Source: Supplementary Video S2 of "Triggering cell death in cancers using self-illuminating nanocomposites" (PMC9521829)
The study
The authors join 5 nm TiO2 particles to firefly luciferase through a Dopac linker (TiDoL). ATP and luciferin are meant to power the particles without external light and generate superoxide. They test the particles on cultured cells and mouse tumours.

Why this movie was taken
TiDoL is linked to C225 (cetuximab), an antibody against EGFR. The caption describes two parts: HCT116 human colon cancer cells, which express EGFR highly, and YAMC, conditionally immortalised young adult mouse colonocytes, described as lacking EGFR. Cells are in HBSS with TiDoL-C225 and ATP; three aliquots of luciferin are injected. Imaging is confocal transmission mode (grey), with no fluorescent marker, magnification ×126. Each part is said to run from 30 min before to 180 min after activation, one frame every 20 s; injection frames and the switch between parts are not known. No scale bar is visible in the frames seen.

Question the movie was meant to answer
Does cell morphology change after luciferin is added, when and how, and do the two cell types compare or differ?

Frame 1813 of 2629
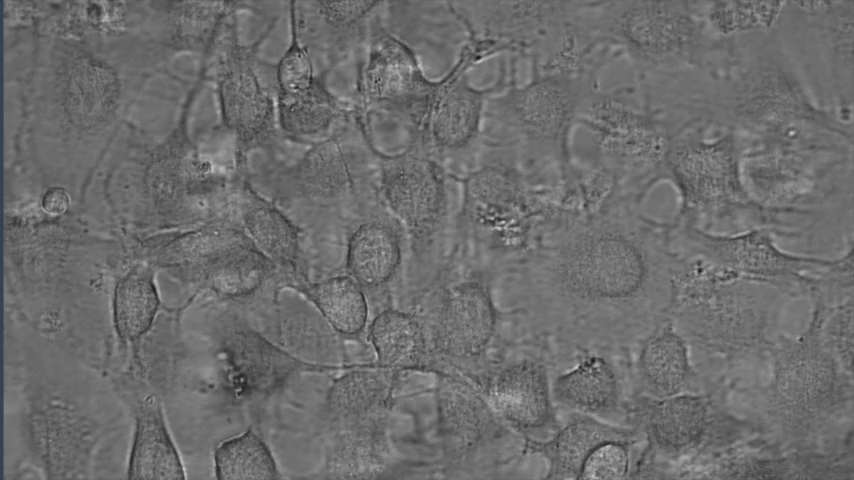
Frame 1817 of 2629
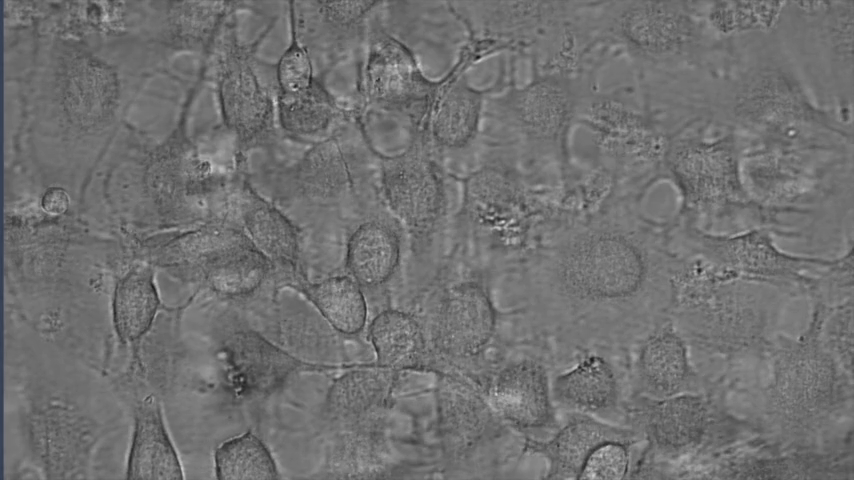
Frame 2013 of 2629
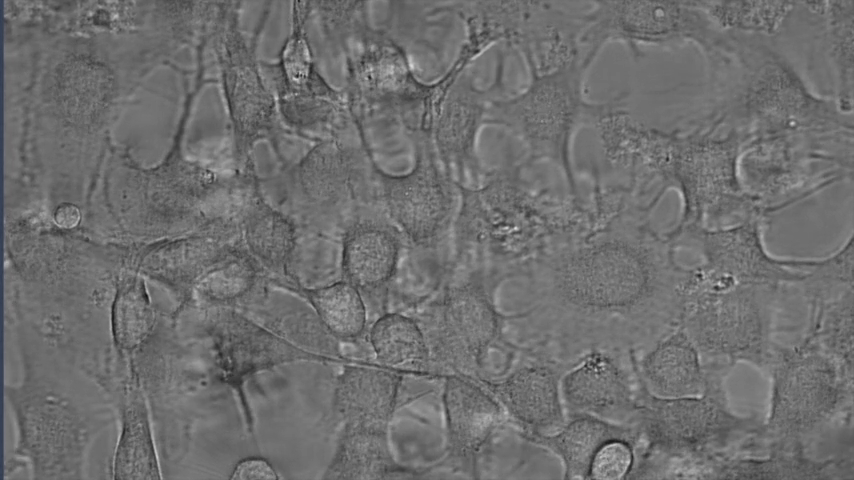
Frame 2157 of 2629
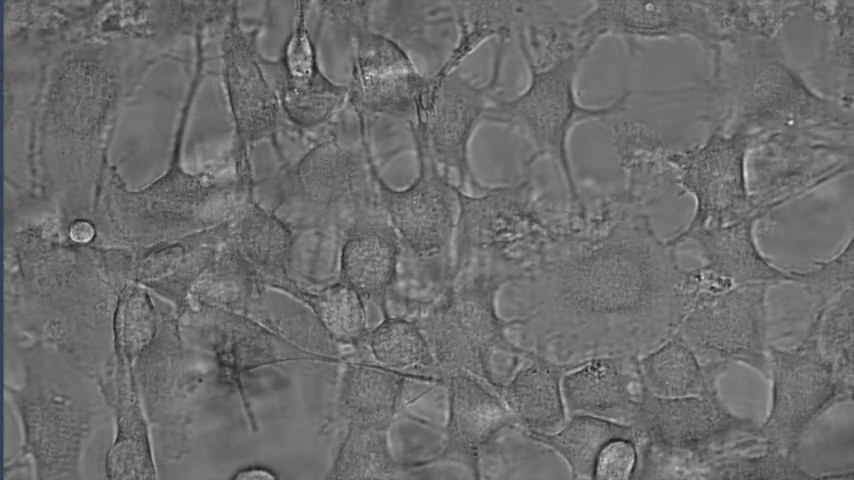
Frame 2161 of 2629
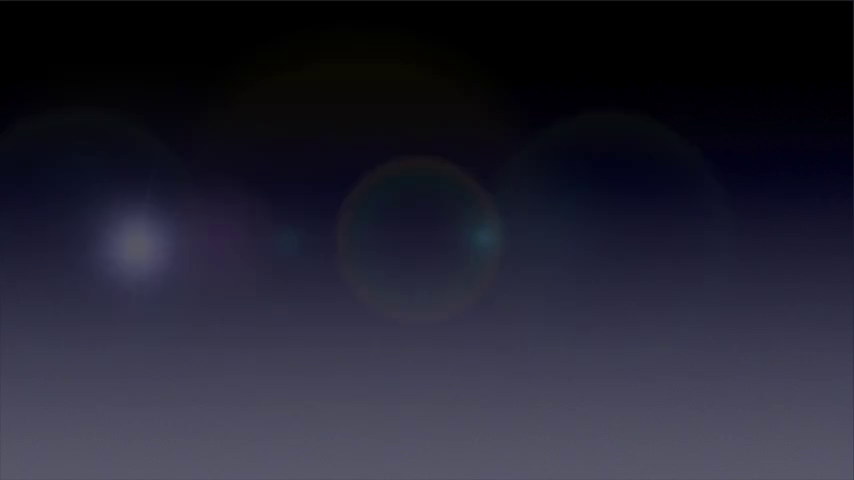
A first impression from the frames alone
Round, rim-bounded openings resemble holes dewetting through thin cytoplasm rather than junctions pulling apart. Seen: several smooth rounded openings start small between 1877 and 1965 in areas that looked like continuous thin cytoplasm, grow gradually and share a well-defined curved rim. Others are polygonal with corners, so there may be two classes. Established: very thin endothelial cells can open round transcellular tunnels when contractility falls. Inference: some YAMC gaps may be holes through one cell, which would mean lowered contractility or thinning, the opposite of the contraction reading in the notes. Without membrane labels, cell borders are unclear and retraction stays possible.

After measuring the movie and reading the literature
Gaps widen in supposedly unaffected colon cells
After luciferin is added, rounded openings widen in a layer of mouse colon cells that the paper calls unchanged, but about ten of the fifteen counted were already visible beforehand, and nothing in the unlabelled movie shows whether they lie between cells or pass through a single cell.

Are the rounded openings in the YAMC layer holes through single thin cells, or spaces left by withdrawing cells? The deciding test, a membrane or junction label, does not exist here, and neither does a YAMC movie without luciferin. A test I could run, growth direction, came out against my first reading.

The openings are real. Strictly clear area rises from about 0.5% to about 4% of the field, though a loose threshold shows no net rise after luciferin. Cleanly traced rims hold still before luciferin and then move by up to about 30 px after drift correction. One opening keeps its contrast while another doubles, so focus alone does not explain it.

The first reader's premise, that openings start small in continuous cytoplasm, fails for most: 10 of 15 are already visible in averaged pre-luciferin frames, next to cell edges; 5 of 15 become distinct later. These counts are by eye.

I had argued that growth is one-sided. Rays from 14 openings show that six widen on two or more sides, only one looks one-sided, and the rest cannot be classed. Either reading allows this, so direction is dropped and retraction lowered to about 65%.

What still favours retraction is seen in single openings: F's ruffled edge smooths into an arc as it withdraws, D is cleared by a sweeping margin that ends taut, arcs with cusps hang between fixed points, and (500,150) begins against an existing edge. Circular inward arcs are ordinary for contractile cell edges, so roundness does not argue for lowered contractility.

What favours a hole is opening I: a round clearing spreads inside a pale patch and turns polygonal, at constant outer area. Opening (500,150) may behave alike. A ruptured veil and two overlapping lamellipodia drawing apart would look the same. Known tunnels reseal; I saw no resealing. I give a single-cell hole about 17%.

The paper says YAMC show minor or no changes, but its own Fig 4B displays the gaps, unmarked. HCT116 gaps widen in Video1, as the paper reports, though not in the HCT116 part of this file.

Seen: openings, their prior presence, widening in one YAMC field. Inferred: withdrawal of margins. Untested: one cell or several, contractility, and whether luciferin is the cause, since the baseline holds few distinct images. What is left as new is small: one YAMC field called unchanged visibly opens gaps.

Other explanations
1. Hole through a single thin cell in at least one opening: about 17%. For: round start and spread in I, possibly (500,150); multi-sided widening in six of 14; the ring appears closed on all sides until late. Against: 10 of 15 pre-exist; no resealing seen by eye, whereas published tunnels are transient, about 10 um in radius, and reseal (PMC5490010). Size does not decide it: about 9-18 um across if 0.2 um per px, my estimate by eye from the Fig 4B scale bar. Lowered contractility: no measurement here bears on it.
2. Focus change exposing existing gaps as main cause: about 10%. For: sharpness rises about 8%, I gains contrast at constant area, and the clear-area rise vanishes at a loose threshold. Against: C keeps its contrast to 1981; clean rims move by up to about 30 px.
3. Remaining share: mixed or other. As for the trigger (luciferin products, injection and medium change, serum-free HBSS, light, temperature), cannot tell: onset is in the post-luciferin segment but without a control.

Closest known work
Nearest opened: PMC5490010 (passages), transcellular tunnels in endothelial cells with relaxed actomyosin, described as cellular dewetting. Same: rounded rimmed openings of similar size. Differs: labelled, through one cell, transient and resealing.
PMC8391736 (passages): circular concave arcs at contractile cell edges. Same: arc shape. Differs: labelled cells on patterns or in gels.
PMC10008632 (passages): contraction opens holes in smooth-muscle sheets, followed by dewetting-like retraction. Differs: multicellular, larger.
PMC10959525 and PMC2367025 (endothelial border retraction and gaps): search abstracts only.
Source PMC9521829 (opened): reports widening spaces in HCT116, not in YAMC.
Left as new: only that gaps also widen in one YAMC field described as unchanged; Fig 4B already displays it.

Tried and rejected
One-sided growth as a sign of edge retraction: first drawn from kymographs and seeded patches, then not upheld by the drift-corrected rays, so dropped. In a check several traces jump lines (A2 bottom and right, B top, C bottom, D bottom, G sides, E top and bottom, (500,150) bottom) and are not used. Radial contours failed for F, G and K. Patch tracking slid along edges for I and (500,150). Greedy tracking of F locked on a weaker line. Opening-curve fits not made: uneven image repeats, uncertain real time. Roundness as a test rejected. Focus as sole cause rejected by control C.

